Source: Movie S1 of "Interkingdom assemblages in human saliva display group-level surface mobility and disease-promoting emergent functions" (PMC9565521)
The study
The authors let the bacterium S. mutans and the fungus C. albicans, together or alone, bind from human saliva to saliva-coated hydroxyapatite disks (a stand-in for tooth enamel), then film how the attached cell groups develop into biofilm under flow.

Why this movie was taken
It is the bacteria-only condition, an aggregate of wild-type S. mutans (UA159) without fungus and without drug, filmed for comparison with mixed and fungicide-treated groups. Green is S. mutans, labelled with the nucleic acid stain Syto9, which is also supplied in the medium so that new cells are labelled. The medium (tryptone-yeast extract with 25% saliva and 1% sucrose) flows at 100 µl/min at 37 °C. The single panel is a side view (orthogonal projection) of confocal z-stacks (1 µm z-step), taken every 30 min; the printed clock runs from 0 to 450 min. The dashed line near the bottom is not defined in the legend; it presumably marks the disk surface. Scale bar 50 µm.

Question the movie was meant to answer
What happens over time to the size, shape and position of an S. mutans aggregate on the surface when no fungus is present?

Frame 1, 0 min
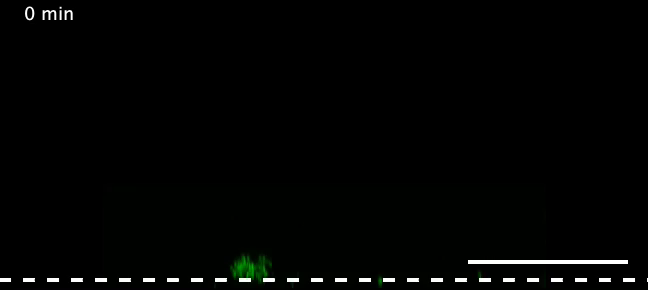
A small clump of *Streptococcus mutans* has settled from saliva onto a mimic of tooth enamel and is about to be fed sucrose under flow. From other work, the cells grip the salivary coating through surface adhesins such as the antigen I/II protein P1. Once sucrose arrives, their secreted glucosyltransferases (GtfB, C and D) split it and polymerise the glucose into sticky α-glucans, which bind cells to each other and to the surface. The cells also ferment sugar to lactic acid. *S. mutans* has no flagella, so an aggregate can enlarge only by division, matrix production or capture of passing cells. The experiment asks what size, shape and position such a cluster reaches without the fungal partner.

At time zero the Syto9-stained aggregate is about 13 µm wide and 8 µm tall, sitting directly on the presumed disk surface. That size probably means many cocci already clustered together, although axial blur draws the cells into vertical streaks and exaggerates height. The uneven signal, with a dimmer gap near the top, suggests loosely packed chains. Only a few tiny spots, probably single cells or short chains, lie elsewhere along the surface, so most of it is uncolonised. Glucan is unlabelled, so any matrix present is invisible here.

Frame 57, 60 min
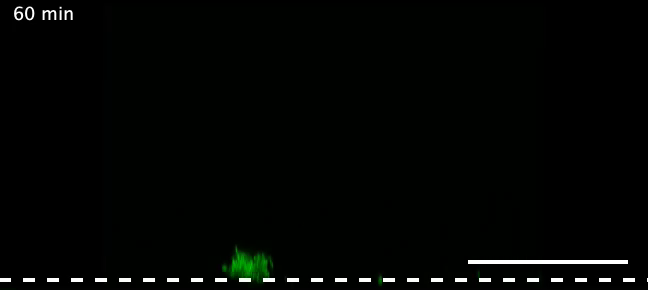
The aggregate has begun to grow in place, both enlarging its outline and packing more cells inside it. The 30 min picture is indistinguishable from the one at time zero, so it is probably a repeated image and the change cannot be timed within the hour. By 60 min the side-on area of the main body is up by almost half, its Syto9 signal per area by about a quarter, and the gap near its top has largely filled. Total signal rises not quite twofold, which fits roughly one round of division: *S. mutans* typically doubles in one to two hours (1.8 h for this strain in one rich broth; PMC8264796), and daughter cocci stay attached in chains and are probably glued by new glucan. Continued dye uptake by existing cells could account for part of the brightening, but not easily for the new outline.

The main body is now about 9 µm tall. One narrow projection reaches 10 to 11 µm, perhaps a chain extending from the top, and a small cell group has appeared beside one flank, widening the cluster to about 16 µm. That group could be daughters pushed outward or cells captured from the flow. The cluster has not shifted relative to an isolated spot on the same surface, so its attachment withstands the flow. The isolated spots elsewhere show no clear growth yet.

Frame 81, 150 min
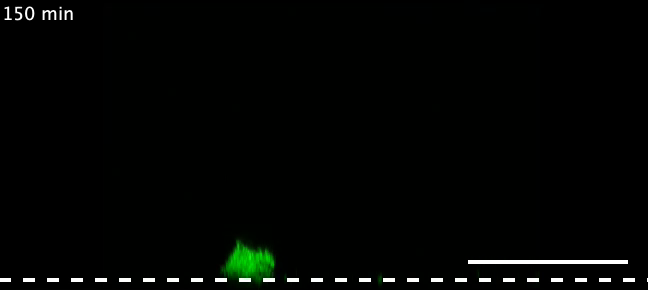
The aggregate is filling its internal gaps and consolidating into one continuous microcolony, still centred on its original footprint. The cell group beside the shoulder flank at 60 min has merged with the main body, while the group on the other flank now touches it but still shows as a small lobe at the base. The narrow projection has broadened at its base into a peak a little over 12 µm high. Width has gone only from about 16 to 17 µm, so much of the new biomass has gone into filling and upward growth. The densest filling comes after 90 min, probably as successive divisions add cocci that stay trapped in chains and in unseen glucan.

Syto9 signal per area has risen by about 40% within the cluster, while the brightest isolated spot on the same surface has dimmed by about a third. That argues against a general increase in staining or imaging and favours more cells per volume, although dye penetrating deeper into the cluster could contribute. The isolated cells still form no new colony. In earlier work on this bacterium and surface, about 60% of initial colonizers were static in this way (PMC7070081); here they may also be damaged or losing daughters to the flow. The aggregate has neither moved nor visibly shed pieces.

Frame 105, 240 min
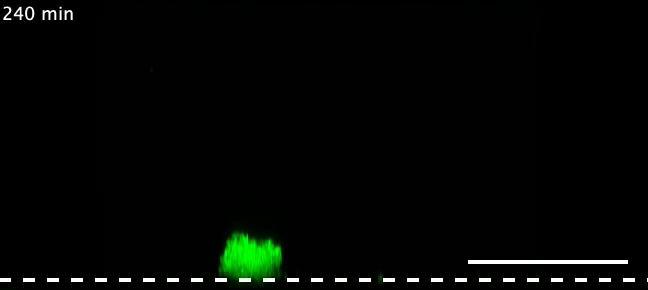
The microcolony has gone from filling its gaps to expanding as a whole, pushing outward on both flanks and upward while staying anchored on the same spot. Its width has risen from about 17 to 20 µm and its height from 12 to about 14.5 µm. If its unseen depth grew in proportion, volume has gone up by roughly 1.5- to 2-fold, or about one doubling in 90 min. With little internal space left, dividing cocci probably push their neighbours outward, while unseen glucan keeps them together.

The slope beside the former peak has filled out, turning it into a broad shoulder, so growth is not confined to one leading chain. Most of the enlargement comes after 180 min. Syto9 also brightens sharply by 240 min, most strongly in the core, suggesting closer packing, though the signal there is near saturation and dye uptake could contribute. The isolated spot remains unchanged, and no satellite colonies have appeared, so growth is still local.

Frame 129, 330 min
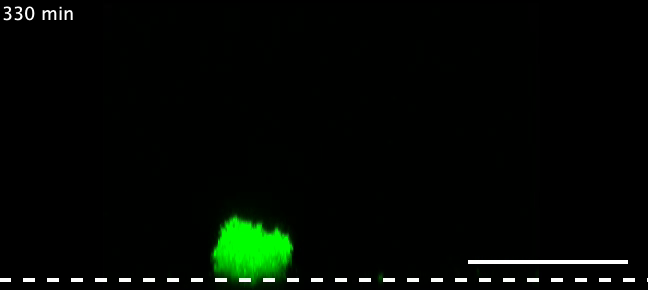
The microcolony continues to expand as a whole, at a fairly steady pace. It has gone from about 20 to 26 µm wide and from 15 to about 20.5 µm tall, a little more than a doubling of volume in 90 min if its depth kept pace. Growth therefore shows no sign of slowing, and sucrose and nutrients probably still reach enough dividing cocci.

The tall peak, shallow notch and lower shoulder persist as the outline enlarges, suggesting that daughters stay beside their relatives, probably bound by unseen glucan, rather than rearranging. The flanks now bulge most above the base, overhanging the contact zone on the shoulder side. Cells there may be better fed by the flow, while adhesion restrains those at the surface. The dimmer base could reflect fewer or less active cells, but light loss or poor dye penetration would look the same.

The advancing shoulder flank has also overtaken its nearest neighbour, a tiny stained spot about 4 µm away at 60 min. That spot stayed put while the colony reached it between 240 and 300 min, and it can no longer be told apart. In earlier work *S. mutans* colonies likewise took in neighbouring bacteria as they grew (PMC7070081), although in a side view it could instead be hidden in front or behind.

Syto9 is now saturated through much of the core, so it no longer reports density there. The colony has not moved, and the more distant isolated spot still has not grown.

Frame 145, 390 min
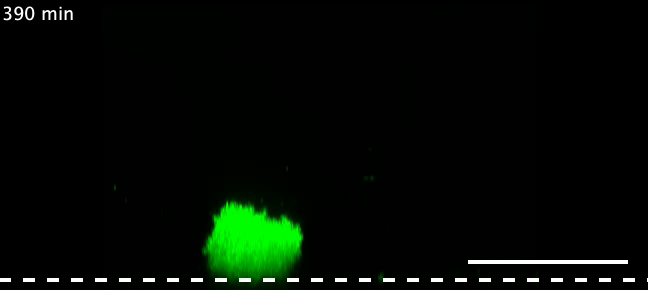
The microcolony keeps enlarging on all sides without leaving its anchor point. It has widened from about 25 to 31 µm and risen from 20 to about 24.5 µm, with similar gains in each half hour. If its depth kept pace, volume nearly doubled in an hour, so growth is at least as fast as before and shows no sign yet of nutrient or acid limitation. The peak has broadened into a ridge and the notch is partly filled, probably because neighbouring cell groups are growing into each other.

The dim zone at the base has deepened as the colony thickened. That favours light loss or limited dye penetration, although slower growth at the base remains possible.

Faint Syto9-stained specks now appear in the fluid above and on both sides. They may be cells shed from this colony or carried in from elsewhere; they have founded no satellites, and the colony has lost no visible mass.

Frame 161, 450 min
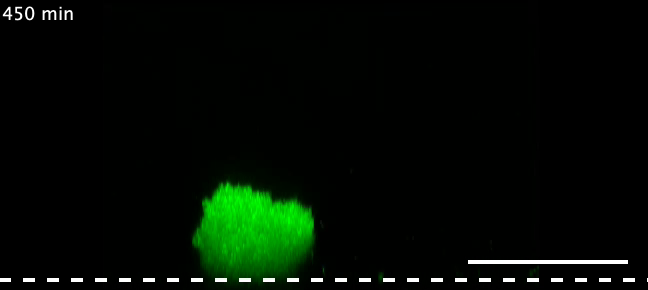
The bacterial colony is still expanding on all sides from its anchored base, widening from about 31 to 38 µm and rising from about 25 to 31 µm in steady steps. If depth kept pace, volume again rose almost twofold in an hour. The ridge, step and shoulder enlarge together, so daughters still remain beside their relatives.

Meanwhile, Syto9 signal falls, first in the lower half and then up to the outer surface. Dimming near the top cannot be explained by light loss through the colony alone. The isolated spot on the same surface keeps its brightness over this hour, which argues against bleaching or a change in imaging. Cells in the colony may instead be outpacing the dye supply or becoming spaced by unseen glucan; the continued growth argues against general decline.

The specks in the fluid at 390 min have mostly gone, so they were probably transient cells. A few faint ones now lie near the surface, one of them close to the shoulder flank, but none has formed a colony. Over 450 min, *S. mutans* alone has built one compact mound, enlarging roughly 35- to 50-fold (between five and six doublings) without visibly migrating.

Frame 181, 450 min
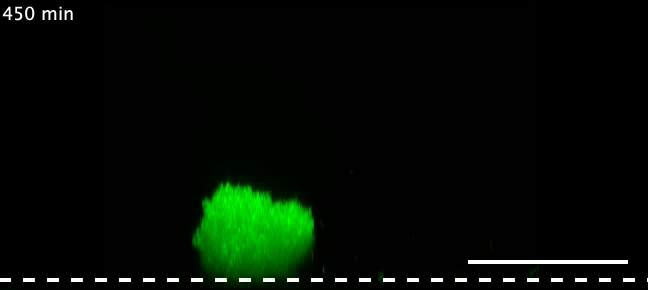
The *S. mutans* colony shows no change here because no biological time has passed: the clock still reads 450 min, and the outline, internal Syto9 pattern and nearby specks match the previous frame. The movie is holding its last time point, so this stillness does not mean that growth has stopped. The last measured interval still showed expansion, and whether acid or nutrient limitation would later slow it is not shown.

The endpoint is a single anchored mound, about 38 µm wide and 31 µm tall, with most of the neighbouring surface still bare. The roughly 35- to 50-fold enlargement describes the space the colony occupies, not its cell number: early filling of gaps would make it an underestimate of cell gain, while unseen glucan between cells would make it an overestimate. Without the fungus, this aggregate grew where it was attached, without visibly moving along the surface.

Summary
*Streptococcus mutans* is non-motile. From other work, its adhesins hold it to the salivary coating, and its glucosyltransferases turn sucrose into sticky glucans, so daughter cells tend to stay where they are born; given glucose and fructose instead, it grew as a mesh of chains without microcolonies (PMC7070081). The movie fits that picture, although glucan itself is unlabelled.

The aggregate began about 13 µm wide and 8 µm tall, with internal gaps. The 30 min picture matches time zero and is probably a repeat. Until 150 min the aggregate enlarged its outline (to 17 by 12 µm) and filled its gaps to a similar extent, as Syto9 signal per area nearly doubled. It then expanded on both flanks and upward, reaching 26 by 20.5 µm at 330 min, 31 by 25 µm at 390 min and 38 by 31 µm at 450 min, overtaking one tiny neighbouring spot on the way. If its depth kept pace, occupied volume rose roughly 35- to 50-fold, doubling about every one and a half to two hours up to 240 min and then steadily about every 70 min to the end. The mound stayed anchored, lost no visible mass and did not visibly stop growing. Syto9 signal per area peaked at about 330 min and then fell, at the base first and throughout the colony by 450 min.

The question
Without fungus, the aggregate enlarges into one compact mound where it attached. Its width and height rise about three- to fourfold (0 and 450 min). Its shape changes from a loose, low clump to a dense dome by 150 min; from 330 to 450 min its height stays near 0.8 of its width, with the same peak and shoulder. Its midpoint shifts by only about a micrometre, while both flanks advance and the base stays at the surface.

The movie answers clearly for this aggregate in side view. It answers only partly in general: depth and motion along the viewing axis are hidden, and there is one aggregate. In the companion movie with growing fungus, the bacterial mass rises off the surface and its centre shifts about 40 µm sideways; with the fungus stopped by nystatin, the mass grows in place, as here.

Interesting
Isolated Syto9-stained spots on the same surface found no colony in 450 min. Earlier work on this bacterium found that about 60% of settlers stay static and that most single cells stay very small while aggregates become large microcolonies (PMC7070081), so clustered cells may grow or hold on better. The spots here could also be dead cells or debris. The lack of growth is clear; the cause is uncertain. Viability staining and tracking many single cells and clusters of known size would test this.

The peak-and-shoulder outline persists from about 240 to 450 min as the mound enlarges. Lineages probably stay in place and divide throughout much of the colony, rather than only at its edge. I am moderately confident. Mixing two differently labelled strains, with and without *gtfB* or glucanase, would show whether glucan locks them in place.

Occupied volume keeps its pace after 330 min although Syto9 dims, finally even near the top. The isolated spot does not dim, which argues against bleaching or a change in imaging, and the large bacterial masses in both companion movies fade late as well. The dye may be running short inside big colonies, or glucan may be spacing the cells apart. My confidence is low. A constitutive fluorescent protein imaged with labelled dextran incorporated into glucan would separate cell number from matrix.

